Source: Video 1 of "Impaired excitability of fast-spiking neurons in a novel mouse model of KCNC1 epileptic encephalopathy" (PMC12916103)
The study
The authors made mice carrying one copy of Kcnc1-A421V, a variant of the Kv3.1 potassium channel subunit found in patients with developmental and epileptic encephalopathy. They study these mice with slice electrophysiology, staining, behaviour tests, EEG and in vivo calcium imaging.

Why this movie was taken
It is an example from the in vivo two-photon imaging of an awake, head-fixed Kcnc1-A421V/+ mouse (older than P50). It opens with a text title card. After that, the left panel is the two-photon field in layer II/III of primary somatosensory cortex, seen through a cranial window. Neurons express the calcium sensor GCaMP8m from a virus (grey, brighter when calcium rises); probably the version not restricted to cell bodies, but this is not stated for this clip. The right panel is infrared video of the mouse under the objective, on a stage where it can run. Imaging was at 30 Hz; playback speed, clip time and scale are not given.

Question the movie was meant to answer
What does neuronal calcium activity look like across the field in this mouse, and what is the mouse doing at the same time?

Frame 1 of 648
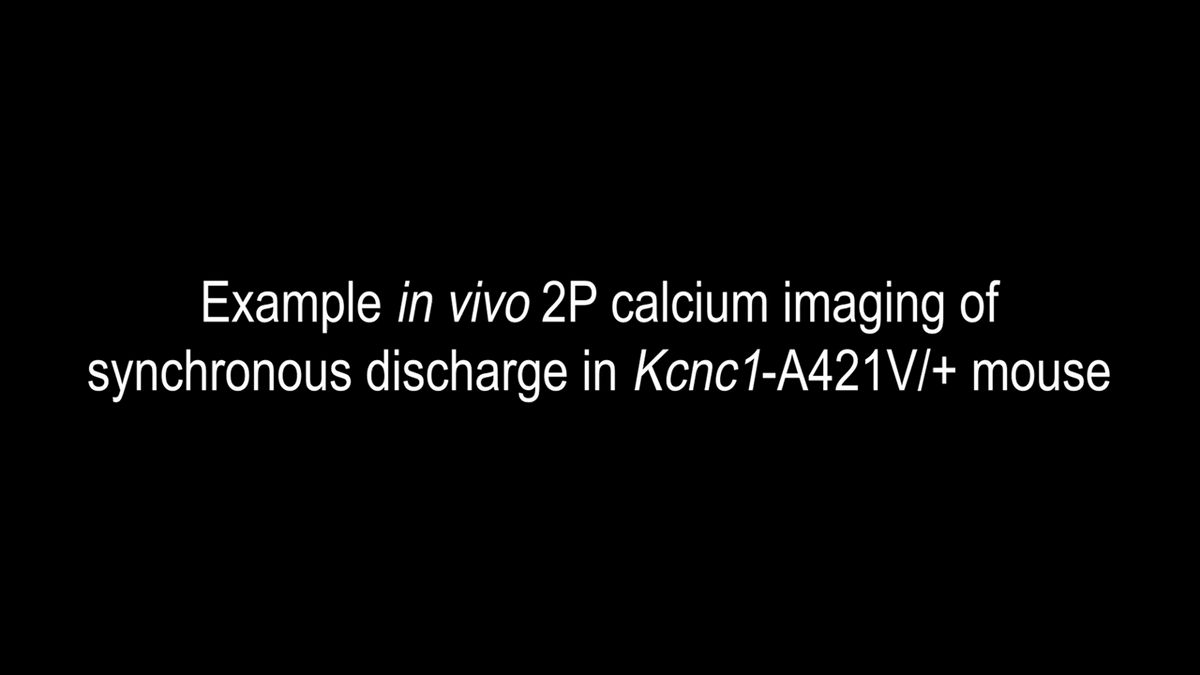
The system is the upper-layer circuit of somatosensory cortex in an awake mouse, where layer II/III pyramidal neurons excite one another and are held in check by local inhibitory interneurons. Kv3.1 channels matter most in fast-spiking parvalbumin interneurons: from other work, they open only at depolarised voltages and close quickly, so each spike is brief and sodium channels recover in time for the next. High-rate firing lets these cells restrain pyramidal neurons quickly, keeping layer II/III activity normally sparse and largely unsynchronised. Because Kv3 channels are tetramers, one A421V allele could also impair channels containing normal subunits; weakened interneuron firing would then probably let excitation recruit many neurons together.

GCaMP8m will report this indirectly, as calcium entering during spiking and, if the sensor fills processes, in the neuropil of dendrites and axons as well. The mouse video will test whether any shared calcium rise accompanies a jerk, running or no movement.

The present state of the cortex and animal cannot be read, because this frame is only a title card. It announces a "synchronous discharge" in the Kcnc1-A421V/+ mouse, which is the authors' label and still has to be seen in the neurons.

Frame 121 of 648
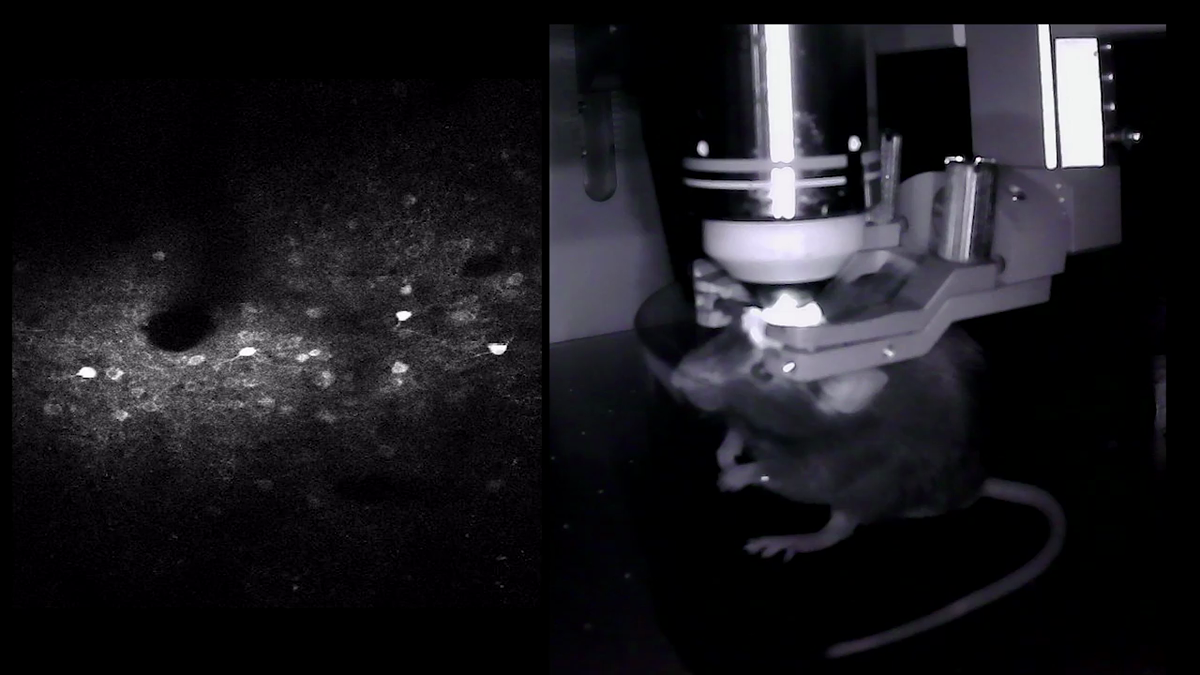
Layer II/III is not in a field-wide discharge in this first view. A handful of somata are very bright, while many neighbours are dim rings around dark nuclei, as expected when GCaMP8m stays in the cytoplasm. This uneven pattern fits sparse activity, with inhibition still probably keeping most pyramidal neurons from firing together. However, one frame cannot separate a calcium rise from strong sensor expression, and the brightest cells, which look filled, may simply carry more sensor or have it in their nuclei.

The faint mesh between somata is probably neuropil, dendrites and axons carrying the sensor, which favours the version not restricted to cell bodies. The dark oval among the neurons is probably a blood vessel, which contains no sensor. Labelled tissue is brightest in a band across the field, more likely from uneven viral expression or optical access than from local activity.

The mouse is hunched with its forepaws raised toward its chest and a hind paw extended; a single posture cannot show whether it is still or moving.

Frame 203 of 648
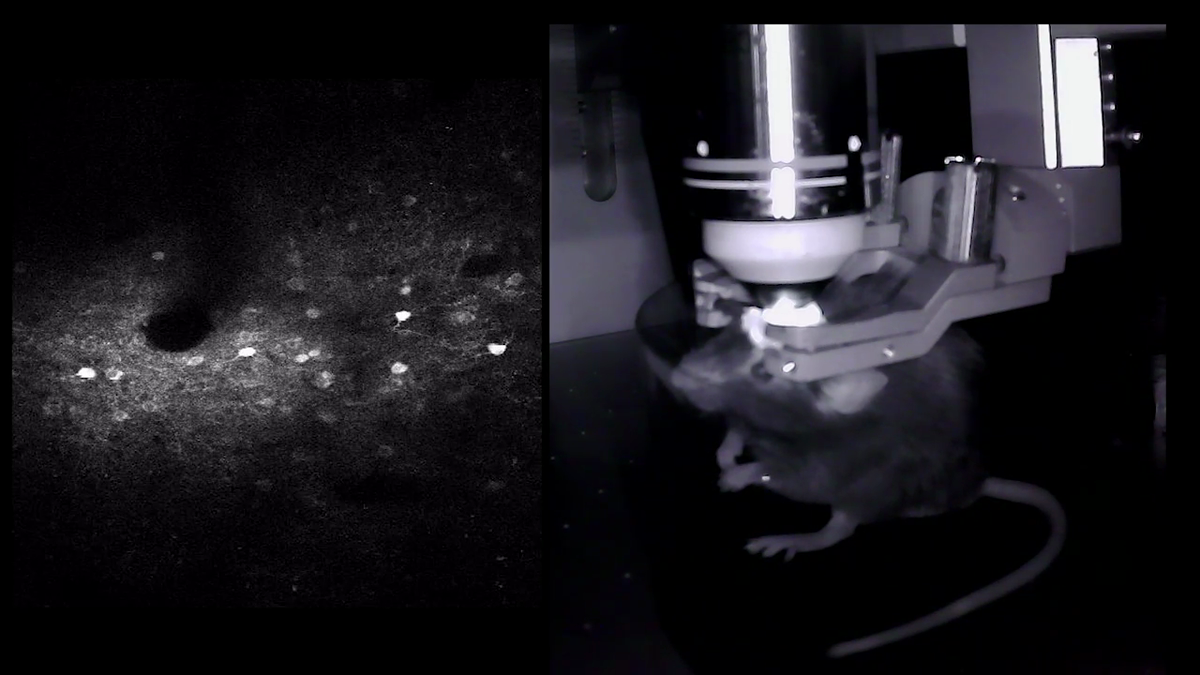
Layer II/III is in a sparse baseline state, but its neuropil calcium is not flat. It climbs by about a tenth across the labelled tissue early in the interval, sinks below its starting level and returns by the end. Few somata join, and neuropil in normal awake cortex also varies coherently over hundreds of micrometres (PMC5519560), so shared subthreshold or distant input to dendrites and axons is a likelier source than a discharge.

A soma pressed against the vessel brightens strongly about a third of the way through and fades within a few images. The soma beside the brightest cell at the field's edge fills in over the same period and then partly fades. Neighbouring cells do not change with them, so these are probably brief spiking bouts, kept local by inhibition that still seems adequate here.

The brightest somata stay bright throughout. GCaMP8m signals normally halve within about a tenth of a second after activity ends (PMC10060165), so heavy sensor expression or chronically raised calcium is likelier than one burst, although sustained firing is possible and brightness does not identify a cell type. The mouse keeps its hunched posture without running or a jerk, probably in quiet wakefulness.

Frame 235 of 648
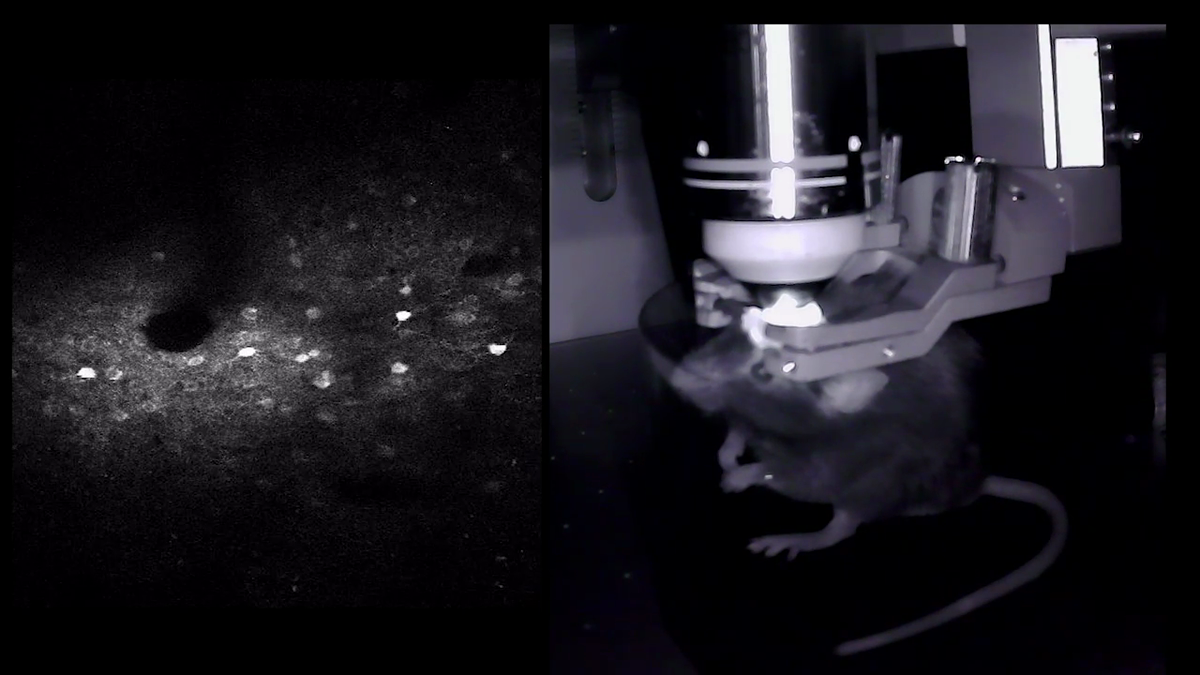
Layer II/III is still active in only a few cells, and two of them now rise and fall nearly together. The soma beside the brightest cell at the field's edge, which had filled in earlier, is back to a dim ring. Meanwhile a soma next to the vessel and another farther from it brighten in the second half of the interval, reach their peaks at about the same time and are still raised at the end. Such paired timing could reflect shared synaptic input, or chance. Neighbours stay nearly steady and the two cells lie well apart, which favours separate spiking over a change in focal plane.

The neuropil does the opposite, peaking just after the interval begins and then easing by about a tenth across the field. The pair therefore fires without the wider drive expected in a synchronous discharge, and inhibition is probably keeping recruitment local, although interneuron firing is not measured here.

The mouse makes only slight movements of its snout around the neuropil peak, perhaps a small change in arousal, and otherwise holds its posture with no jerk or running.

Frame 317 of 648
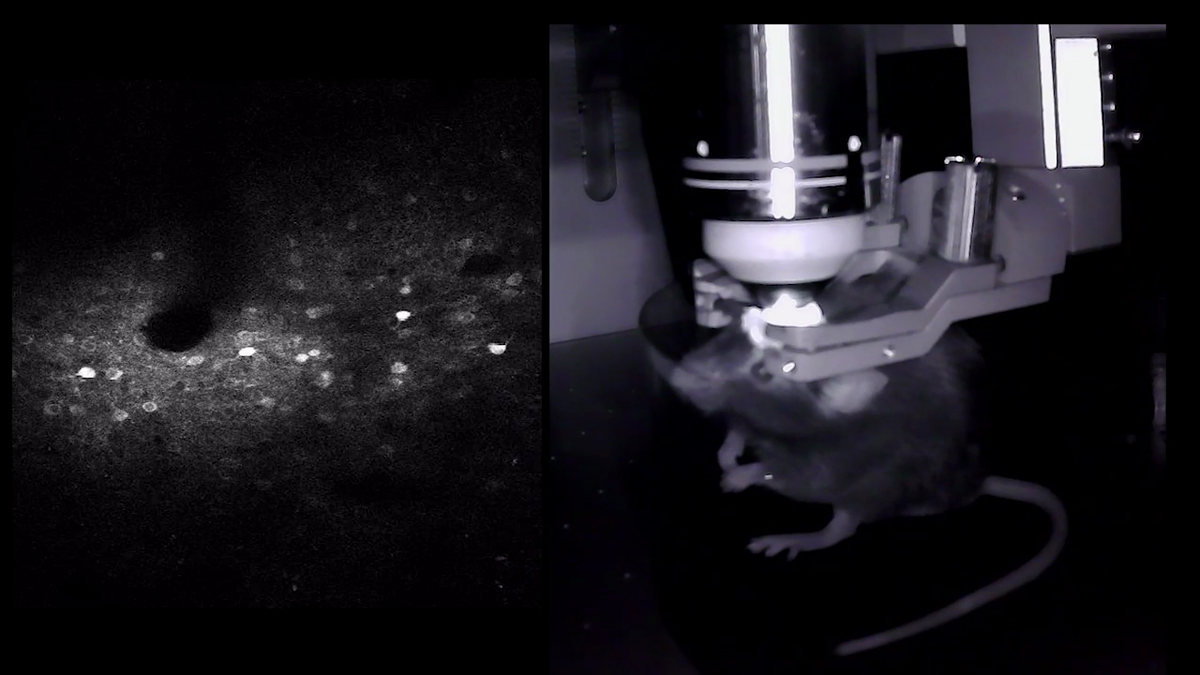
Layer II/III still recruits neurons singly, with no synchronous discharge yet. In the sensor-rich band below the vessel, one neuron that was barely visible brightens into a sharp ring, fades toward its neighbours' level and then brightens again. The ring fits calcium rising in the cytoplasm around a sensor-poor nucleus, probably during two separate spiking bouts. Meanwhile, a soma beside the vessel and another farther away have dimmed, so activity has moved between cells instead of building across the population.

The second dark vessel-like profile and several faint rings have become clearer, suggesting a small change in focal plane. That could explain some newly visible somata, but not readily the on-off-on sequence in one cell. The neuropil brightens slightly around the first of these rises, but no lasting shared increase follows. Local inhibition is therefore probably still limiting spread, and the mouse keeps its posture without a visible jerk or running.

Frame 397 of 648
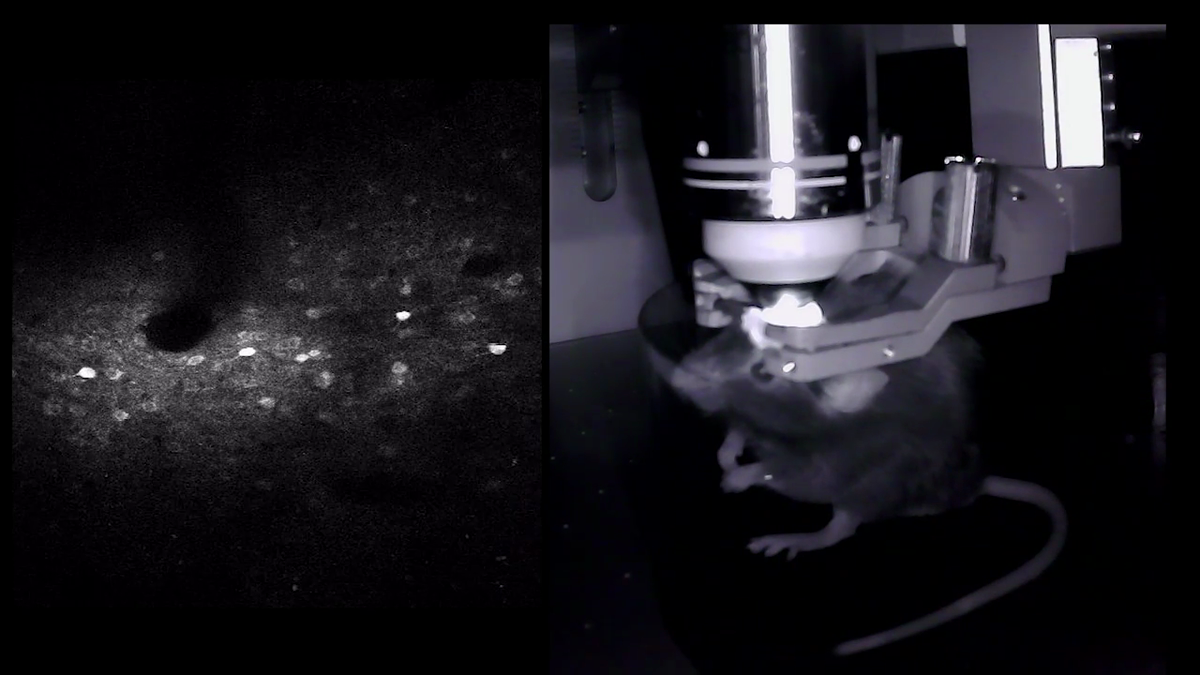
Layer II/III is still in its sparse, unsynchronised state, and no discharge has begun. The ring-shaped neuron below the vessel lets its calcium fall back to rest early in the interval. A second ring, farther below the vessel, then becomes the most clearly active cell: it brightens after the midpoint, stays raised for several successive images and sinks back before the end. Its rise is slower to clear than a single transient, so it is probably a run of spikes. The tissue around it keeps the same fine structure, which makes spiking a better explanation than a change of depth.

Near the end, a pair of faint rings at the field's edge brightens for a single image and fades. The neuropil varies only slightly, and in the last image it is at the lowest level seen so far. Local excitation is therefore not recruiting the wider network, probably because inhibition is still sufficient at rest, and nothing in the calcium signal gives warning of a coming population event.

The mouse keeps its posture without a visible jerk or running.

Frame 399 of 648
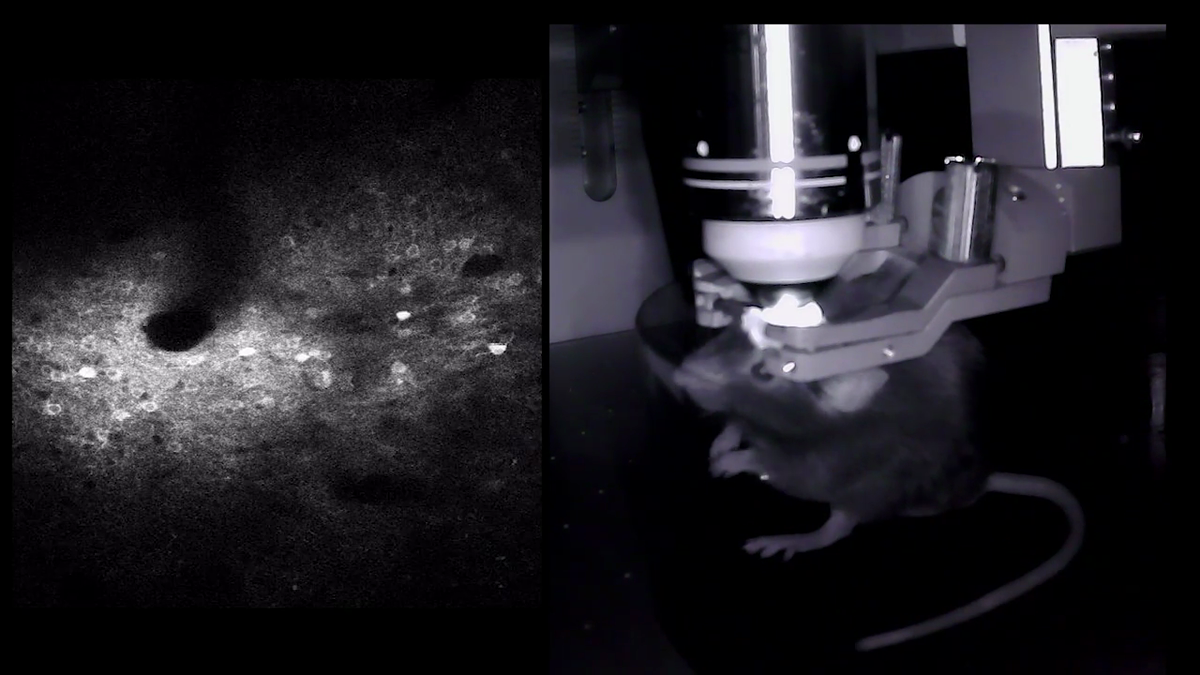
Layer II/III has abruptly entered a synchronous discharge: between one calcium image and the next, neuropil signal about doubles, rising on both sides of the vessel and across the labelled tissue. Many previously faint neurons stand out as cytoplasmic rings at the same moment. The vessel lumen gains very little and the persistently bright somata keep their places, so a focal shift cannot explain the broad rise. The brightest cells gain almost nothing, but they were already near the top of the display range, so their response cannot be judged.

The diffuse signal probably reflects many axons and dendrites active together, as recurrent excitation outruns inhibition. Failure of fast-spiking interneurons carrying A421V-containing channels is a plausible cause, but it is not measured here, and the discharge could have arrived from elsewhere.

The mouse moves in the same interval: its forepaws flick up and forward, its snout and belly outline shift under the fixed head, its tail swings away from the body, and its hind foot begins to slide forward. This fits a brief myoclonic jerk rather than running. The order is open: the cortex could have driven the jerk, or the moving limbs could have sent sensory input back to it, and the calcium image renews only about every fifth video frame.

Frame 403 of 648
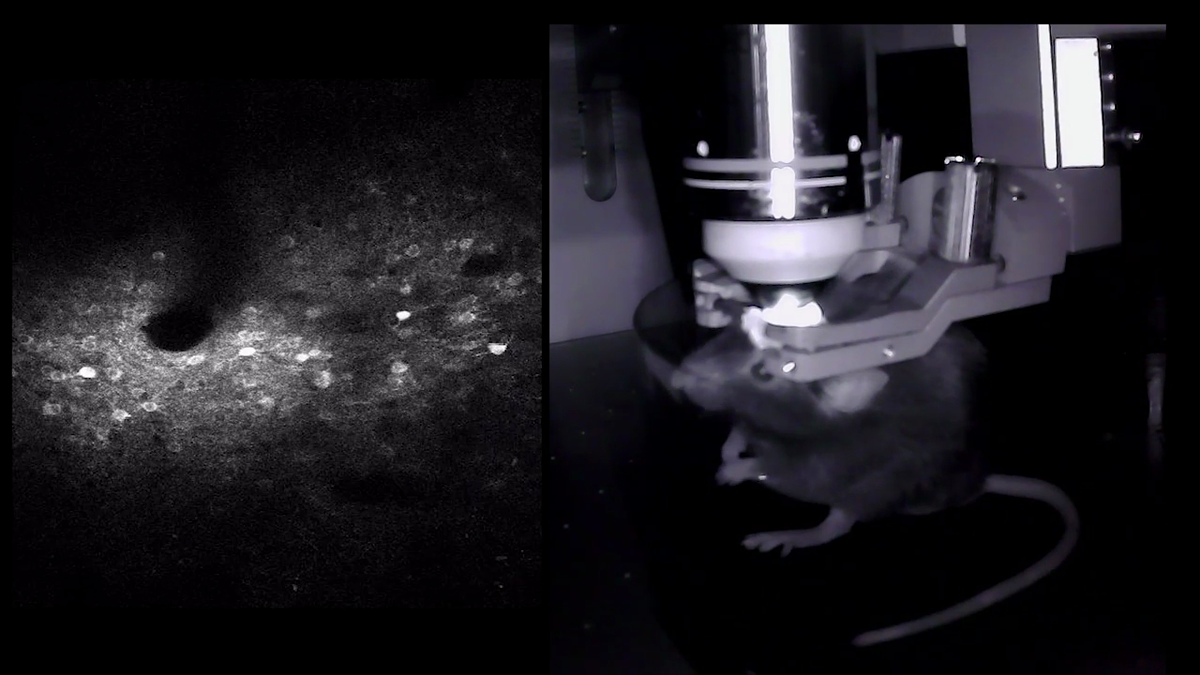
Layer II/III is already coming out of the discharge: by the next calcium image, the neuropil has lost about half of its added signal across the labelled tissue. Somata hold on longer, keeping roughly three quarters of their own added signal, so rings and evenly bright bodies stand out against darker surroundings. Thin axons and dendrites, with high surface-to-volume ratios, generally clear calcium faster than cell bodies, so this order fits one brief synchronous volley better than sustained seizure firing. Some cells could also have kept spiking. Afterhyperpolarisation, synaptic depression or surviving inhibition probably ends the volley, but none is measured here.

No large tissue displacement accompanies the change: the bright somata stay where they were, and the fine structure of the field matches the previous image about as well as it does at rest. Slight depth changes could still alter single rings, but they could not dim neuropil everywhere.

The mouse's forepaws drop part of the way back toward their resting position, while its hind foot slides a little farther forward and its tail stays swung out. The movement is therefore brief and already reversing in the forelimbs, without turning into running.

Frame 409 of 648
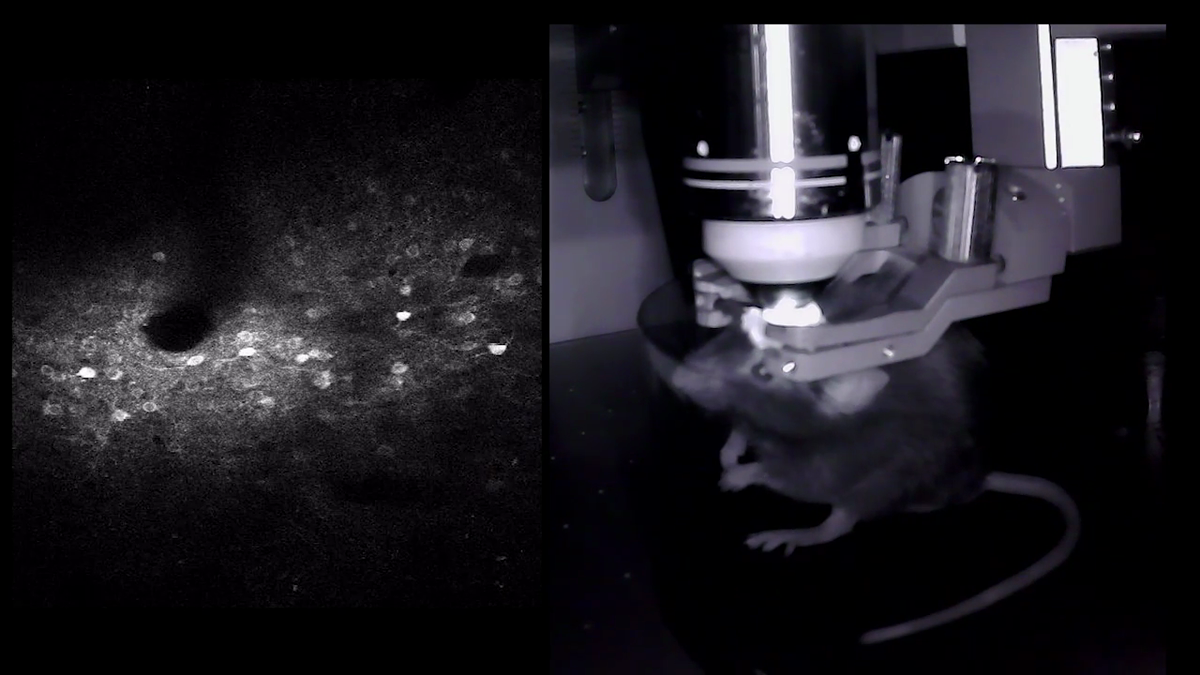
Layer II/III keeps clearing calcium from the discharge, with no second volley. Neuropil is down to about a quarter of its added signal, while somata still keep about half of theirs. This fits slower clearance from cell bodies than from thin processes, once synchronous spiking has stopped or fallen sharply.

Recovery is uneven among neurons. The soma just beneath the vessel keeps its brightness while its surroundings darken, and a curved neurite along the vessel's lower edge stands out beside it. One soma in the dimmer tissue away from the vessel even brightens as its neighbours fade, although it gained little during the discharge itself. Late or prolonged spiking in a few cells is therefore likely, perhaps because these neurons were released as inhibition faded or were driven by axons still active after the volley. Tissue settling to a slightly different depth could sharpen some of them.

The mouse's forepaws return to their resting place and its hind foot slides part of the way back, while its tail drifts slightly farther out. The jerk-like movement is ending without turning into running or sustained convulsive movement.

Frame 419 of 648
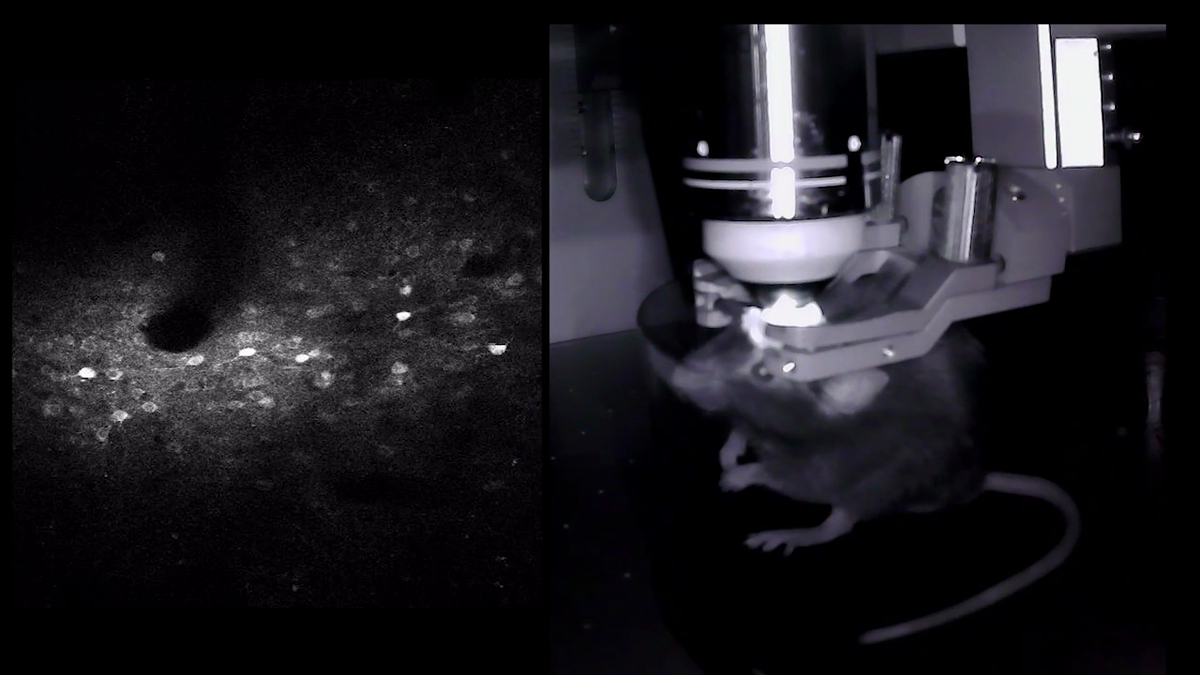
Layer II/III recovers unevenly: calcium keeps falling across most of the field, but a strip of tissue below the vessel briefly holds or rises again. In that strip, two neurons that had joined the discharge and then dimmed, one of them the ring farther below the vessel, brighten a second time and fade by the end. Neuropil beside them brightens slightly with them, while tissue beyond and above the vessel goes on dimming. This fits a small, local round of renewed firing after the volley, perhaps sustained by recurrent excitation among neighbours, and it does not spread into a second field-wide discharge. A depth change is less likely, because the fine structure elsewhere stays the same, but it cannot be excluded.

Two other cells also stay active longer than the network. The soma just beneath the vessel remains raised, and the late-starting soma in the dimmer tissue continues to climb to its peak. By the end, neuropil is back in its resting range.

The mouse keeps its posture: its forepaws stay at rest and its hind foot and tail only settle slightly. The local firing therefore has no obvious motor counterpart, and the whole event looks brief and self-limited rather than a sustained convulsive seizure.

